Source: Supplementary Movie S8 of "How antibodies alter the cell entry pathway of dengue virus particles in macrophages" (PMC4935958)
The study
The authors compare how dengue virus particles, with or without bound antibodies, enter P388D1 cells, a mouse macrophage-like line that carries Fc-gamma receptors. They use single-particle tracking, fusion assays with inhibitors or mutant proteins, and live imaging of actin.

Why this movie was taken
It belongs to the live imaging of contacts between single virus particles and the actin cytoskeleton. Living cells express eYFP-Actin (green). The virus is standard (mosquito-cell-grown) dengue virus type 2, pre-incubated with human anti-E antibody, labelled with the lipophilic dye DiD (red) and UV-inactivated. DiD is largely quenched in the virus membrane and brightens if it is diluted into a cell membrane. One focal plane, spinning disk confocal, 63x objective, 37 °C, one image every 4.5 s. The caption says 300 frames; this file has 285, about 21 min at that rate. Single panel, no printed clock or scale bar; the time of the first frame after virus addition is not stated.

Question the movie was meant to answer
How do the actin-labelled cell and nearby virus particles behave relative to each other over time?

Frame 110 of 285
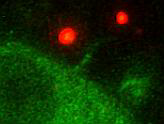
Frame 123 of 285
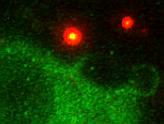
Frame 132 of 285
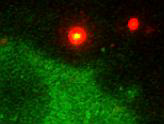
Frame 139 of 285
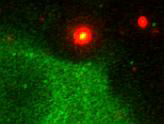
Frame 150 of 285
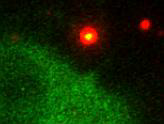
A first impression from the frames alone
The outer particle is slowly drawn cellward, in a movement hidden by field drift. Seen: from about frame 106 the second particle keeps an almost constant offset from a dim spot beyond the outer particle. It also keeps its offset from the faint spot near the nucleus. These spots form a fixed frame that removes shared drift. In that frame only the outer particle travels. By my reading of the sheets, its separation from the second particle falls by about half between frame 138 and the end. The net path runs sideways and toward the cell margin where the late thin process is rooted. The earlier notes said nothing was pulled in and called this a loose tether. Inference: an actin-poor membrane tether or retraction fibre is shortening, so weak traction on this one particle may succeed where ruffles fail. Alternatives are rolling on the substrate, flow, or a tether to the second particle.

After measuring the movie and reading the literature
One uncaptured virus particle creeps beside its macrophage
After removing the drift of the picture, one of the two bright virus particles outside a macrophage is seen to creep about halfway toward the other, roughly toward the root of a thin cell process, but nothing visible holds it during the fastest part, so a pull by the cell is not shown.

The movie shows a macrophage reaching repeatedly toward antibody-coated dengue particles. The first reader claimed that, once drift is removed, only the outer particle moves, and that it is drawn toward the cell. The first half holds; the second is not shown.

What fails or is missing comes first. No membrane dye, z-stack, inhibitor or cell-free control exists here. In the fast phase no green link is found in 4 of 5 windows, although the same measurements detect the visible processes. In Movie S6 only 3 of 8 outside particles head for the nearest cell; 3 move away.

The movement itself is real, for 1 of 2 bright particles beside 1 cell. Three reference spots keep their spacing to about 0.5-1 px, while the cell margin slides tens of pixels past them; they mark something close to the substrate. The outer particle first edges away, then from about frame 140 its distance to the second particle falls from 61 to 30 px. Frames 141-190 carry two thirds of this, almost straight. Later motion is not clearly directed (p 0.06-0.22), and significance depends on the start frame.

"Cellward" needs care. The net path lies 9 degrees from the root of the late process, a point picked by eye, and the distance to it falls from 96 to 62 px. But the cell edge retreats, so the gap to the body does not close steadily. In the fast phase the path points at the second particle (4 degrees off), not along the process (28 degrees).

A green process does point at the particle in frames 7-27, 97-117 and 227-282 (14 of 29 windows overall, counting one doubtful window at 177), and late on ends at or very near it. Fig 3C shows the same arrangement in other cells. An actin-poor tether is therefore not needed for those periods; for the fast phase it remains a guess. The particle also moves more smoothly than loose ones in S6, which favours some attachment, to cell or glass. In S7 one particle neared the cell before visible contact, though the text calls such targets not moving.

The source paper cites this movie only for repeated attempts and, in the parts I opened, plots no tracks. Filopodial pulling and virus transport along protrusions are known, as are long filopodial holds that do not move bacteria. I judge this a confirmed, small, unreported displacement whose cause is open: intermittent filopodial traction (0.42) barely leads passive creep (0.38).

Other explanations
1. Slow rolling, local flow or loose substrate attachment, the process meeting the particle only at times: 0.38. For: in S6, 7 of 8 outside tracks move 16 px or more with no link established, and 5 of 8 do not head for the nearest cell; pairs shift by 19-57 px in 22-54 frames, exponents up to 1.66. Against: the particle is smoother than S6 particles; uniform flow is unlikely as 3 of 3 reference spots stay put, unless stuck.
2. Link between outer and second particles: 0.12. For: 4 degrees alignment in 141-191. Against: second particle yields less than 2 px; 62 degrees off in 241-285.
3. Pushing or stirring by ruffles: 0.05. Peak speed (0.8 px/frame at frame 167) precedes the burst at about 174.
4. Imaging artefact: 0.03. Drift is excluded by the fixed spots. Integrated red falls from about 20,000 to 14,000 near 130-138, so height probably changed, but this cannot make a 30 px sideways path.

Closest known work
Nearest opened: PMC4935958 (source): same cells, virus and protrusions; full pull-back in 54 s (Fig 5C). Left as new: a slow, partial, unplotted displacement of one particle in a movie used for repeated capture attempts.
PMC2518865 (opened): HPV-16 moves along actin-rich filopodia and retraction fibres by retrograde flow; also a "confined with slow drift" class. Differs in virus and cell, and there the virus is on the protrusion.
PMC3791455 (opened): macrophage filopodia hold surface-bound E. coli for many minutes without moving them; here the particle moves.
PMC4785137 (opened; review): filopodial retraction and viral surfing are established.
PMC1913848 (Kress 2007): tried, not available; known only through its citation in PMC3791455.

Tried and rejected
Against the reading: no cellward bias in S6 (3 of 8); S6 particles move as much or more; no link in the fast phase; motion after 191 not significantly directed; the test weakens with other start frames. Rejected methods: rigid cell-body registration to the fixed spots (shifts hit the search limit); distance to cell edge as "cellward" (edge retreats and ruffles). S6 drift correction from the green channel is not validated (green and red steps correlate -0.17 and 0.06), but raw and corrected angles give the same counts. S7 tracking after frame 11 is unreliable and unused; its nucleus reference scatters by about 5 px. My earlier draft said the early process lasts to frame 37; the frame-37 window is only z 1.9, corrected to 7-27.

